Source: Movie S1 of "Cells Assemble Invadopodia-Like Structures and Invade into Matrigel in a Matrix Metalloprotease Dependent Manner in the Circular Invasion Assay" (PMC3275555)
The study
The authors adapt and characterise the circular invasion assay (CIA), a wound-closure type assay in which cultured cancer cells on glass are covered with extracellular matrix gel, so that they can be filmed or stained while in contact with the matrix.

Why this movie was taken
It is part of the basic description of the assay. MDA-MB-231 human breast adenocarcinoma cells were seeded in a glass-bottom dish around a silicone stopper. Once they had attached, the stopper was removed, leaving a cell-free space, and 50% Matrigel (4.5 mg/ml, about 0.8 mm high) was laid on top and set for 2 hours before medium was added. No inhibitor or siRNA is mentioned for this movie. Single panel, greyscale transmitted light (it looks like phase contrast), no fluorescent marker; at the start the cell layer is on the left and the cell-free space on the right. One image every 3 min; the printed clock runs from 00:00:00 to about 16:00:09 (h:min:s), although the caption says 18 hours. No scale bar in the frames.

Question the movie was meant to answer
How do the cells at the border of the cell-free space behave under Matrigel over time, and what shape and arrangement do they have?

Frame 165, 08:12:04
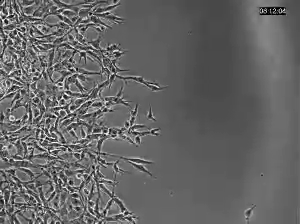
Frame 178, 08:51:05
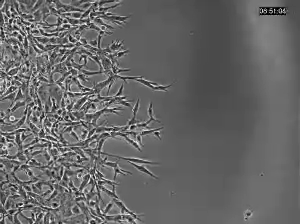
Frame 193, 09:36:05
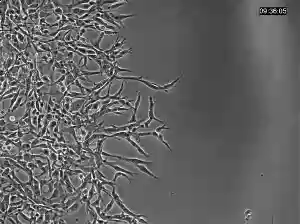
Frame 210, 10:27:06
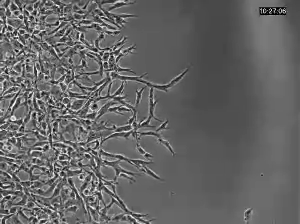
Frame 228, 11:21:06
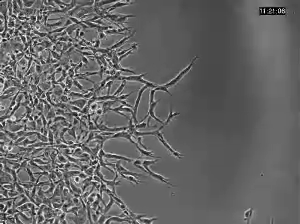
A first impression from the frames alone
Two neighbouring cells point across the gap at the upper file long before they touch it. Seen: from about 08:30 two slender cells on the junction-file side lie parallel to each other and roughly along the border, both aimed at the upper file. They keep that heading until contact at about 10:27-11:00. Outward free space is open to both, but neither turns into it. The notes treat each meeting singly, as guided or chance. Inference: two cells sharing and holding an off-axis heading across about a cell length of clear gap makes chance less likely. Possible guides are strained or aligned matrix between the files, thin unresolved processes, or a soluble cue. Alternatively, one spindle may simply have copied its neighbour's alignment.

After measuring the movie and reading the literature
Two cells bridge to a neighbouring cell file
Two neighbouring breast cancer cells under Matrigel really do hold a sideways heading for about two and a half hours before joining a nearby file of cells, but the movie does not show that they are aiming at it.

When MDA-MB-231 cells invade under Matrigel they leave the layer as files. Here two slender cells on a lower file grow sideways, along the border, and join the upper file. That is seen, in 2 of 2 named cells, in one field. The left cell held 67-75 degrees from outward over frames 156-204 and the right one 78-107 degrees over 153-204, apart from one segmentation dropout, while their gaps closed. The stage was steady (14). No process to the upper file is visible until about frame 186 for the left cell and 204 for the right (35).

Two parts of the description need correction. The space was not empty for the left cell: a thin process from a middle group came within about two pixels of its tip from about frame 138, though touching is not resolved, and this group later joined its flank (8, 13, 40). The right cell was forked: it first pointed outward, and kept an outward prong while the upward one grew (8, 13, 16). Both bodies began side by side (12), so they are not independent.

Why they took this heading is untested, since the matrix cannot be seen and nothing was cut or blocked. What can be counted does not show aiming. Tips pointed at a foreign cell in 3 of 32 tracks in this movie (12.2 expected) and 15 of 31 in Movie S2 (16.3 expected) (40). A mirror test and a permutation test also show no attraction (17, 22). All three are weak, because tips grow away from the layer behind them. In S2 one arm came within four pixels of a file tip and withdrew (28, 40).

Some measurements go the other way. The upper file covered only 10-12% of headings early and 26-29% at frame 156 (22), so two independent cells would both hit it in roughly 1-8% of cases; but these were adjacent and picked after the event. Both kept within about 33 degrees of the nearest point, and a third cell later bridged to the same file (23).

I think undirected forking, a persistent axis and crowded geometry suffice (about 65%). Matrix guidance is the main rival (about 18%).

The paper prints this field with its loops in Figure 1A without comment (18); Figures 2-4 show forked cells and speeds but no headings (41-43). The nearest known work is probe cells in Matrigel, which extend in random directions and form cables (36, 39); directed outgrowth between clusters, MDA-MB-231 among them, is also in print (30). What is left is one instance, whose inference the data do not carry.

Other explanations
1. Matrix strain or aligned matrix guides them (about 18%). For: three successive rungs to one file; headings within about 30 deg of the nearest point; shown for other cells in fibrous gels (PMC2711623, PMC10797481). Against: no excess of aimed tips in 2 of 2 movies measured, and the withdrawn arm in S2. Untested: matrix is not visible.
2. Neighbour copying or shared origin (about 10% as main cause; may add to the best explanation). For: adjacent bodies at frames 121-133; R turns up only after L already points up. Against: R turned after parting from L. n = 1 pair.
3. Thin process as guide (included in the remainder): not seen to the upper file before about frame 186 (L) or 204 (R). From the middle group one comes within about 2 px of L and may have affected L; finer processes cannot be excluded.
4. Soluble attractant (about 5%): proposed for tumour clusters in Matrigel (PMC10483614); untested here.
5. Drift, focus or splice artefact: not supported.

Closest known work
Nearest: PMC4366230 (opened, passages). Tumour aggregates in Matrigel put out probe cells that meet those of a neighbour and form cables; the authors say probes extend in random directions, also where no aggregate lies. Same: sideways probing, then bridging. Differs: aggregates, days, and MB-435-Br1 or glioma-derived lines in the examples. 
PMC10483614 (opened, passages): clusters, MDA-MB-231 spheroids among them, extend protrusions towards neighbours in Matrigel; non-random, soluble cue proposed. Differs: cluster scale. 
PMC10797481 (opened, passages): endothelial pairs extend towards each other before contact along force-aligned fibres. 
PMC2711623 (opened, passages): cells on fibrin orient to neighbours. 
PMC2491634 (opened, passages): original circular invasion assay; no bridging in passages seen. 
PMC10532327 (not opened, abstract opening in search): MDA-MB-231 capillary-like tubes in Matrigel. 
Left as new: only this instance, two single cells joining an invading file in this assay.

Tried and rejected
Drift and duplicated frames (3, 14): no artefact. Cosine to nearest foreign cell with permutation (17): no attraction, biased because the layer lies behind. Mirror-side test (22): none; it found L and R but scored R 20 v 23 px and L 24 v 19 px, so power is weak. Observed against expected hits (40): no excess; the S1 deficit (3 v 12.2) mostly reflects outward growth and is not read as avoidance. Early process to the upper file (35): none seen. My first draft said the middle-group process reached L's tip; the pointwise check (40) leaves about 2 px unresolved, so I narrowed it. S7 by eye only (about 15 min per file frame, compact front). S3-S6 and S8 not examined.

